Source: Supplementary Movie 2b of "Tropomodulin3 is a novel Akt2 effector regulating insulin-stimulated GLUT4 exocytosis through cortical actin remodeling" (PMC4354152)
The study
The authors work with cultured mouse 3T3-L1 adipocytes. They reduce or alter Tropomodulin 3 (Tmod3), a protein that caps the pointed end of actin filaments, and test what this does to the insulin response, including actin organisation near the plasma membrane, surface delivery of the glucose transporter GLUT4 and glucose uptake.

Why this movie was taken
It is one of a set comparing control, knockdown and re-expression cells, each with or without insulin. Here an adipocyte with shRNA knockdown of Tmod3 was serum starved for 2 h, then given 100 nM insulin at time zero. It expresses Lifeact-tdTomato (red), a live marker of F-actin. Imaging is by TIRF microscopy, which lights only about 200 nm above the coverslip, so the signal comes from the ventral surface and the cell periphery. Single panel; one image every 15 s for 30 min, at 37 °C. No clock or scale bar is visible in the frames supplied.

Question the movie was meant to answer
How does F-actin near the plasma membrane behave, at the cell periphery and across the ventral region, during insulin treatment of a Tmod3-knockdown adipocyte?

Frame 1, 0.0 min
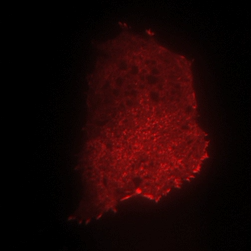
The adipocyte takes up glucose on demand: insulin acts through PI3K and Akt2 to send GLUT4 storage vesicles to the plasma membrane, where they must cross, and probably use, a thin actin cortex before fusing. In other work on fat and muscle cells, insulin remodels this cortex, and blocking actin dynamics impairs GLUT4 delivery. Tmod3 caps filament pointed ends, especially on tropomyosin-coated filaments, slowing subunit loss and gain there. Depleting it tests whether the cortex can still reorganise when insulin arrives; GLUT4 itself is not imaged here.

At time zero the starved knockdown cell is well spread and still maintains an organised ventral cortex, so losing Tmod3 has not abolished F-actin. Lifeact marks a dense mesh of small puncta in the central and lower ventral region, perhaps actin patches at endocytic sites or caveolae. Short radial bundles stud the lower margins, probably anchored at adhesions, and thicker bundles meet at a bright knot along a concave edge, suggesting tension. Round Lifeact-poor spots in the upper half are probably lipid droplets crowding the cortex. The dimmer upper and left regions may hold less actin or sit farther from the coverslip. This is the baseline; no insulin response can be read yet.

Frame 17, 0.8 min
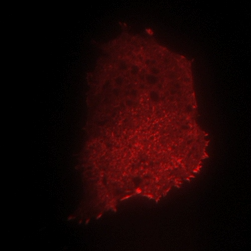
In the first 50 seconds of insulin, the knockdown cell keeps its shape and its overall cortical organisation, and shows no coordinated actin response yet. Most ventral puncta can still be matched from one image to the next, while some brighten or fade, so this cortex is turning over gradually despite Tmod3 loss rather than being rebuilt every 15 seconds. The short marginal bundles and the knot on the concave edge hold their positions, which supports anchorage at adhesions and steady tension. The thicker cable running right from the knot is the exception: it already stands out less from the mesh behind it, so its filaments are probably disassembling or unbundling locally.

By 0.8 min the whole cell is about 8% dimmer, knot and mesh alike. A change shared so evenly is more likely bleaching, focus or TIRF depth than filament loss. In other work on adipocytes, insulin activates PI3K and Akt within a minute or two, with actin remodelling following over minutes, so a quiet cortex this early does not show that the response is blocked.

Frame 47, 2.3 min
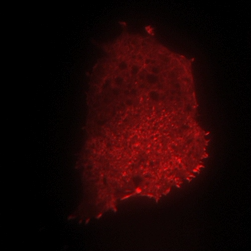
The knockdown cell keeps turning over and locally rearranging its cortex in the first two minutes of insulin, without spreading, ruffling or building a continuous band of F-actin at its edge. Ventral puncta brighten, fade and regroup, and by 2.3 min some are coarser, notably just inside the lower right margin. The accompanying gain in signal, however, comes in a single 15-second step and is shared by the whole cell, so it looks like a focus or TIRF-depth change and says nothing about net filament assembly.

Around the lipid droplets, the thinner cortex looks less speckled, and fine filaments now stand out, some meeting at a small node and others curving along the upper right edge. Filaments may be bundling or being drawn together by myosin there, although the same focus change could also reveal them. Bundles along the lower right margin stay sharp in place, but the cable to the right of the concave-edge knot has faded almost into the surrounding mesh, so this edge loses one of its thicker bundles early. Without the control cell, none of this can be assigned to insulin or Tmod3 loss.

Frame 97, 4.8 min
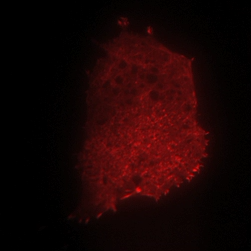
Between 2 and 5 minutes of insulin, the knockdown cell's ventral cortex loses punctate contrast while its outline and adhesion-like bundles largely hold. The central puncta keep exchanging but stand out less and less after about 3 minutes, leaving a finer, more even mesh. This flattening goes beyond the modest dimming of the whole cell over the same minutes, which is probably optical, and the marginal bundles stay sharp. Actin patches are therefore probably dispersing into the mesh, although a small focus change could add to the look; net filament loss is not shown.

At the upper tip, one small F-actin tuft enlarges into a cluster of spots while its neighbour shrinks. Local assembly can therefore still occur, perhaps in small protrusions or contacts touching the coverslip, and uniform bleaching cannot explain both changes. The small node among the lipid droplets has dispersed, so it was probably transient. Some lower-margin bundles have shortened, but the concave-edge knot persists, consistent with maintained tension. The cell still builds no continuous peripheral F-actin band.

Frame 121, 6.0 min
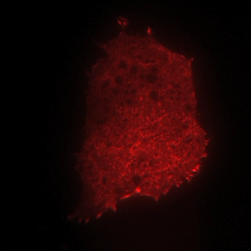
The knockdown cell continues to even out its ventral cortex, with short-lived order forming locally. Isolated central puncta keep blurring into a finer mesh, so patch actin may be exchanging into finer cortical filaments. Lifeact signal rises between the puncta and around the lipid droplets, but it rises by a similar fraction in the rest of the cell, and more weakly in the anchored knot. That shared gain is better explained by focus or TIRF depth than by new filaments, and it cannot show where actin has gone.

Puncta near the cell centre gather into a small branched cluster from about 5.6 min, and a short oblique row of F-actin above it persists for about a minute while nearby spots come and go, so it is probably a filament bundle. A short filament also appears above the droplets.

At the right margin one small projection shortens as its neighbour extends a thin spike, so edge actin still turns over. The lower bundles and concave-edge knot hold, and the cell neither spreads nor builds a continuous peripheral band.

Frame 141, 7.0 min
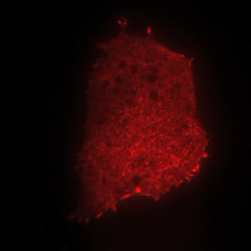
The knockdown cell keeps remodelling its cortex locally while its overall architecture stays put, still with no spreading, ruffling or continuous peripheral F-actin band at 7 minutes of insulin. The oblique row near the cell centre breaks up into separate puncta, so it was a short-lived alignment, not a stable bundle. The branched cluster below it persists but loosens, whereas coarser F-actin continues to gather just inside the lower right margin. Such local gain and loss suggests ongoing filament turnover, perhaps with some myosin-driven clustering.

At the edge, a small projection on the right margin brightens at its base and the neighbouring lower bundles stay sharp, consistent with assembly or tension at adhesions. F-actin along the upper right edge also looks slightly more continuous, but this is confined to one stretch. The tuft at the upper tip thins into fewer spots, reversing part of its earlier growth. The concave-edge knot and the filament above the droplets hold. None of this yet looks like a coordinated insulin response, though a control cell is needed to judge that.

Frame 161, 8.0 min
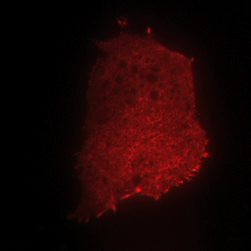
The knockdown cell disperses its central F-actin cluster while actin at the margin holds. The branched cluster near the centre loosens and has largely blended into the mesh by 8.0 min, which fits local turnover or loss of myosin-driven gathering. The coarse patch inside the lower right margin remains recognisable and dims only in step with its surroundings, so it outlasts that cluster. The whole cell dims by about 8% over this minute, the anchored knot included. That shared loss points to focus or TIRF depth, perhaps with bleaching, rather than net filament disassembly. The lower-margin bundles stay sharp and one brightens against this trend, so adhesion-linked bundles are probably more stable than the cortical patches.

The thin spike on the right margin has shortened to a stub. The slanting upper right edge keeps its stronger F-actin line, but this still covers one stretch of the margin and is not a cell-wide band. The filament above the droplets has given way to fine curved strands. At 8 minutes, remodelling remains local, without spreading or ruffling.

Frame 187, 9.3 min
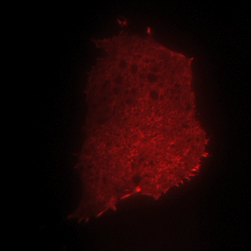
The knockdown cell dims further by 9.3 min, but it does so everywhere at once, so this is not evidence that its ventral cortex is losing filaments. Centre, lipid-droplet region, lower left and concave-edge knot all fall together, by about 14% for a typical region since the bright point near 7 min, and all had risen together before it. Such a shared rise and fall is most simply a slow drift in focus or TIRF depth. The oblique streaks near the centre do fade into the mesh, a local change of arrangement.

Assembly has not stopped. Puncta left of the cell centre gather into a small cluster by about 9.1 min, and short streaks become clearer just inside the right margin from about 8.5 min. The coarse patch inside the lower right margin is still recognisable. Bundles beside it stay sharp, whereas one bundle base near the lower left weakens, so bundle stability varies along the edge.

The slanting upper right edge keeps its F-actin line, and the upper left corner sharpens slightly. At 9.3 minutes the cell still shows no broad spreading, ruffling or cell-wide peripheral F-actin band.

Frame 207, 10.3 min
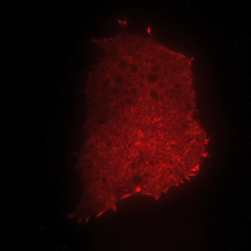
The knockdown cell is shifting where its cortical F-actin is concentrated. Puncta just above the earlier left-of-centre cluster strengthen into a coarser group from about 9.8 min and persist, while that cluster loosens and the coarse patch inside the lower right margin stands out less. Because neighbouring areas change in opposite directions relative to one another, local assembly and disassembly, perhaps with myosin-driven gathering, explain this better than bleaching or focus. The whole cell also brightens by about 10%, reversing the preceding dimming, so neither swing is a measure of net filament mass.

At the margin, adjacent lower-right bundles brighten, some by more than the cell as a whole, and partly merge at their bases, while the lower-left bundles stay distinct, consistent with sustained adhesion and tension. The upper left corner reaches out slightly, and tiny spikes become clearer along the upper left edge; they are probably small protrusions or retraction fibres. The concave-edge knot holds. At 10.3 minutes these changes remain local, with no ruffling or continuous peripheral F-actin band.

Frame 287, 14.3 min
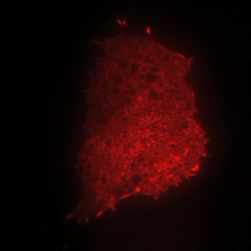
The knockdown cell makes its first clear change of outline, a local retraction. From about 12 min the upper right margin bows inward, while the corner above and the edge below stay attached, so it becomes a concave arc. The F-actin line that had strengthened the slanting edge above the corner fades by about 12 min, just as withdrawal begins; whether weaker edge actin helped release the margin is a guess. The upper left corner narrows to a thin point. Cortical tension is probably pulling membrane in between fixed adhesions, though adhesion loss alone could also release the edge.

Beneath the cell, the coarse central clusters dissolve into more evenly spread puncta. Lifeact signal dips until about 12.8 min and then climbs through 14.3 min across the whole cell, a swing that fits focus or TIRF depth. The gain is larger just inside the lower right margin, so some actin may really be gathering in that patch. A small F-actin focus below the lipid droplets persists from about 12.3 min. The lower adhesion-like bundles and concave-edge knot hold, and no continuous peripheral band forms.

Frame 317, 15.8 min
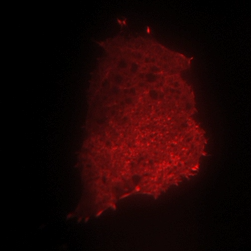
The knockdown cell keeps retracting at its upper right margin, where the shallow arc has deepened into a sharp notch by 15.8 min. The corner above stays anchored and the flank below barely moves, so the membrane is being drawn in between fixed attachments. Thin F-actin strands among the nearby lipid droplets stand out more clearly and one brightens toward the notch, probably bearing tension, which modestly favours actomyosin pulling over passive adhesion release. The upper left corner also pulls back slightly, while the F-actin tufts beyond the top edge stay put. Those tufts were there at time zero, so they are standing contacts or fibre tips rather than remnants left by this retraction.

Lifeact signal falls again from its high near 15 min, but it falls alike in the ventral mesh and the concave-edge knot, so this is not local disassembly. The coarse patch inside the lower right margin keeps its excess over the surrounding mesh and may be a real accumulation. Central patches resolve into smaller, separate puncta, and the focus below the droplets disperses by about 15 min. Lower-margin bundles and the knot persist. No peripheral F-actin band forms.

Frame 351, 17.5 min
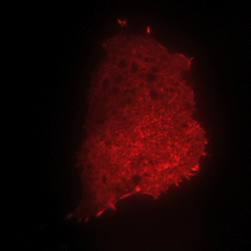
The knockdown cell is reorganising part of its ventral cortex from puncta into short linear F-actin. A streak near the cell centre is recognisable from about 16.9 min, and by 17.5 min several parallel, oblique streaks stand out among the lipid droplets and just inside the right margin. Filaments are probably bundling or aligning under tension there, although the slight overall gain in signal at 17.5 min could mean that a focus change helped reveal them. The coarse patch inside the lower right margin persists and looks more band-like.

Retraction moves to the top of the cell: the upper left corner withdraws further, and the upper right edge dips inward beside its still-anchored corner. The earlier notch softens rather than deepening, and the strand leading toward it fades, so sustained pulling along that strand now looks less likely. The detached top spots, lower adhesion-like bundles and concave-edge knot hold. The cell still forms no ruffles or continuous peripheral F-actin band.

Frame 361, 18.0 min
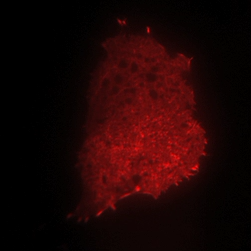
The knockdown cell only partly keeps the linear F-actin it had just formed. Over about half a minute the streak near the cell centre shrinks to little more than a spot and those just inside the right margin lose definition, so these were probably transient alignments of cortical filaments. The oblique streak among the lipid droplets dims slightly but is still clearly traceable, having lasted more than a minute, so it is probably a more cohesive bundle. The coarse patch inside the lower right margin breaks into smaller clusters, so its band-like look did not last. Fine curved strands still run between the droplets, so filaments are being rearranged rather than lost throughout.

At the top, the dip beside the anchored upper right corner deepens into a small notch, consistent with continued membrane withdrawal between fixed attachments. The notch on the right margin stays open. The lower adhesion-like bundles, concave-edge knot and detached top spots hold. At 18 minutes there is still no ruffling or continuous peripheral F-actin band.

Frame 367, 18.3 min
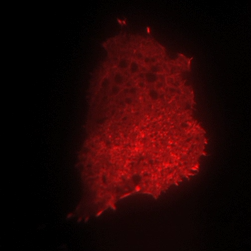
Over these 15 seconds the knockdown cell keeps its ventral cortex essentially in place. Most of the larger F-actin clusters, near the centre and inside the lower right margin, can be matched from one image to the next, so they outlast a single sampling interval even as smaller puncta between them flicker. Lifeact signal rises by about 12% across the cell, and a gain this quick and broad is more likely a focus or TIRF-depth change than a burst of assembly.

Curved strands around the lipid droplets, one running toward the upper right margin, stand out better, and the short oblique streak below them remains intact in the same place. Its persistence supports a cohesive filament bundle rather than a chance alignment of puncta.

The notch at the top deepens only slightly, and the lower adhesion-like bundles and the concave-edge knot hold, with no ruffling or continuous peripheral band.

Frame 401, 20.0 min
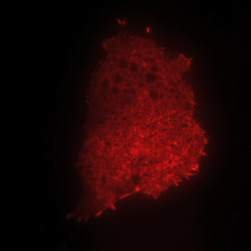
The knockdown cell resumes withdrawal at its top. The edge left of the upper notch pulls back, mainly after about 19 min, leaving small Lifeact-positive spots where the margin had been. The anchored right corner barely moves, so the notch widens. The spots may be adhesion remnants or tips of retraction fibres, which fits membrane being drawn away from fixed attachments.

Beneath the cell, the oblique streak among the droplets comes apart by about 19 min after roughly two minutes, so even the most cohesive of these bundles was short-lived. Central clusters look fainter at 20.0 min, but the whole cell has dimmed by about 9% and the puncta keep most of their contrast against the mesh, so this is not good evidence of disassembly. Clusters inside the lower right margin remain easy to follow. Near the lipid droplets, the strand toward the upper right margin fades and a thin curved one appears nearer the centre, so this network is still rearranging.

The lower bundles persist, while the concave-edge knot dims by more than the cell as a whole and may be losing F-actin. There is still no ruffling or continuous peripheral band.

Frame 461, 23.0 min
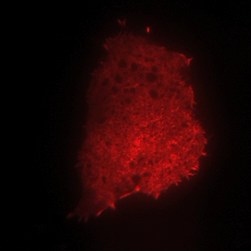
The knockdown cell smooths out the notch at its top from both sides. Fine strands and dim cortex cross the gap from about 20.5 min, its floor moves outward, and Lifeact-positive cortex bridges most of it by about 22 min. Meanwhile the shoulder to the left withdraws, so the nearly straight edge at 23.0 min lies inside the original margin. Actin-driven protrusion between retained attachments probably refills the gap, although membrane settling back into the TIRF layer could look similar. Tmod3 loss has therefore not abolished edge recovery, but the recovery is partial: the notch on the right margin stays open. The left of the two detached top tufts also fades.

Beneath the cell, F-actin gathers near the centre into a compact focus, mainly from 22 min, while the coarse patch inside the lower right margin becomes more diffuse. This favours local redistribution over focus drift alone. The curved strand below the droplets fades as a short oblique one appears among them. One bright lower-right marginal bundle weakens, but its neighbours and the concave-edge knot hold. There is still no continuous peripheral F-actin band.

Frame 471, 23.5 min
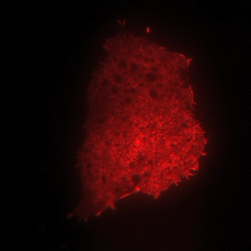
Over these 30 seconds the knockdown cell keeps its recovered outline while its ventral cortex exchanges coarse F-actin structures for a finer mesh. The refilled top edge still runs to the anchored right corner, so the re-extension was not a momentary flicker, though this does not settle whether protrusion or membrane settling closed the gap.

Beneath the cell, the compact central focus persists, but the oblique row above it breaks into separate puncta by about 23.4 min, and the short strand among the lipid droplets fades. The cluster to the right of the focus also loses contrast. Because the focus outlasts its neighbours, local filament turnover or loss of bundling is likely. The slight overall brightening at 23.5 min is quick and broad enough to be a focus or TIRF-depth change.

At the lower-left margin one bright bundle base dims, while the lower-right bundles and concave-edge knot hold. Still no continuous peripheral band forms.

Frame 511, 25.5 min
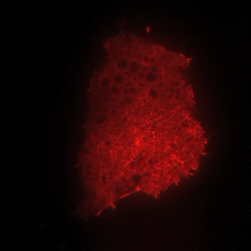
The knockdown cell withdraws its lower-left tip and loses several of its adhesion-like bundles. The tip's terminal Lifeact spot weakens from about 24.2 min and is gone by 25.5 min, with the edge drawn back. The two small bundles beside it fade to faint traces in the same two minutes, leaving the larger oblique bundle as the clearest one there. The brightest lower-right bundle also drops by about a fifth, more than the cell as a whole. Loss of adhesions under tension probably let the tip slip inward, although membrane lifting out of the TIRF layer could contribute. The refilled top edge persists, and the upper left corner fills out, so retraction remains local.

Central puncta blur into a finer mesh, and thin parallel oblique streaks emerge toward the right margin by 25.5 min, probably filaments aligning or bundling again. A beaded oblique row below the central focus stands out from about 24.5 min and remains traceable at 25.5 min. The focus itself and the patch inside the lower right margin also persist. The concave-edge knot holds, with no continuous peripheral band or ruffling.

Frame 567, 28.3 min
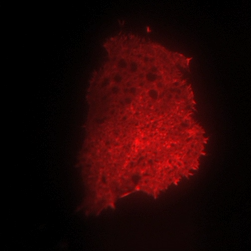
The knockdown cell sprouts short F-actin spikes along its upper left edge while the last distinct bundle near its lower-left tip weakens. The upper left fringe brightens and becomes toothed between about 26.5 and 28.3 min, and similar spikes sharpen on the right flank below the still-open notch. They are probably small actin protrusions or retraction fibres; they form separate teeth, not a band. The oblique lower-left bundle is still distinct at 26.5 min but faint by 28.3 min, with the margin beside it nearly in place. Tension on that attachment has probably fallen, or its filaments are disassembling.

Beneath the cell, the oblique streaks toward the right margin break into scattered puncta, so that alignment was again transient. The central focus persists and looks broader, and the oblique row below it remains traceable. Whole-cell signal is low from about 26 to 27 min and recovers by 28.3 min, which fits a focus or TIRF-depth change better than a burst of assembly.

The refilled top edge, most lower-right bundles and the concave-edge knot hold. At 28.3 minutes the cell still shows no ruffling or continuous peripheral F-actin band.

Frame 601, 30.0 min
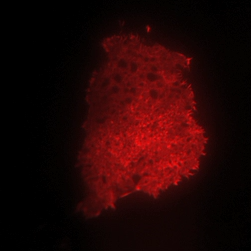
The knockdown cell finishes the half hour with active edges and a ventral cortex still being remodelled. Its lower-left tip re-extends as a rounded, Lifeact-positive lobe from about 29 min, roughly recovering the area lost since 24 min, so that retraction was reversible, though membrane settling into the TIRF layer could contribute. Short spikes keep strengthening along the upper left edge and the right flank, while a shallow dip reopens in the top edge and the notch on the right margin remains.

The central focus stays compact until about 29.5 min, then breaks into separate puncta by 30.0 min as the oblique row below it fades into a more even mesh. Nearby fine puncta stay crisp, so local disassembly or loss of myosin-driven clustering is more likely than defocus alone. The ventral mesh is now about 30% brighter than at time zero, while the concave-edge knot is dimmer, so edge and ventral signal have diverged.

Over 30 minutes of insulin, F-actin turned over and the edge retracted and recovered locally, without sustained ruffling or a continuous peripheral band. That could fit a weakened cortical insulin response, but this cell alone cannot show it.

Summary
Insulin signals through PI3K and Akt2 to bring GLUT4 vesicles to the plasma membrane, where they meet a thin actin cortex. Tmod3 caps filament pointed ends there; in mouse oocytes it helps set actin-mesh density (PMC4931587). In this knockdown cell, the cortex stayed organised and dynamic, its punctate pattern renewing with a half-time of about a minute. Puncta lost contrast between 3 and 8 min, leaving a more even mesh, and the cable right of the concave-edge knot faded within the first few minutes. From about 12 min the upper right margin retracted into a notch that never closed. A second notch opened at the top (17.5–20 min) and was smoothed by 23 min, partly by refilling and partly because its shoulder withdrew. The lower-left tip withdrew from 24 min and re-extended by 30 min. Short linear arrays lasted two minutes or less.

Lifeact signal rose and fell by about 15% every 4–5 min in every region together, including the anchored knot. Focus or TIRF-depth drift is the likeliest cause, so single dips or rises do not report filament loss or gain. Beneath these swings, the ventral mesh ended about 30% brighter, while the knot had dimmed.

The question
At the periphery, F-actin stayed as separate bundles and spikes, remodelling locally without a cell-wide band; across the ventral region, puncta turned over with no sustained early rise. Companion movies give context, one cell each. A scrambled-control cell given insulin brightened its rim by about a third relative to its interior by 9 min and its whole signal by about 70%. The present rim rose only slightly and briefly. A knockdown cell re-expressing an S71D mutant, given insulin, roughly doubled its signal and spread by about a fifth. Unstimulated knockdown and control cells reached gains of 25–30% at some point, so the late gain here need not be insulin's. Puncta turned over at similar rates in all five. This fits a weakened peripheral response after Tmod3 loss, but single cells cannot prove it, and GLUT4 was not imaged.

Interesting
1. Edge bundles and ventral cortex diverge: the knot dims by about 14%, its right-hand cable and the lower-left bundles disappear, yet the mesh brightens. Falling contractility or adhesion loss could do this. Confidence is moderate for edge weakening and low for actin transfer. Image paxillin and myosin light chain with Lifeact and a membrane reference, and photoconvert edge actin.

2. Retraction is local and only partly reversible, between attachments that stay put (15.8, 20.0, 23.0, 30.0 min). Edge F-actin above the corner fades just as the first withdrawal starts. I am confident of the outline change, less so of its cause, since membrane lifting could contribute. Combine TIRF with a confocal membrane marker, and inhibit myosin II or Arp2/3.

3. Puncta turn over at about the same rate with or without Tmod3 knockdown or insulin, whereas rim assembly differs. Tmod3 may matter for building stable peripheral F-actin more than for patch turnover. Confidence is low with one cell per condition. Measure both in many cells, with a pre-insulin sequence and focus lock.

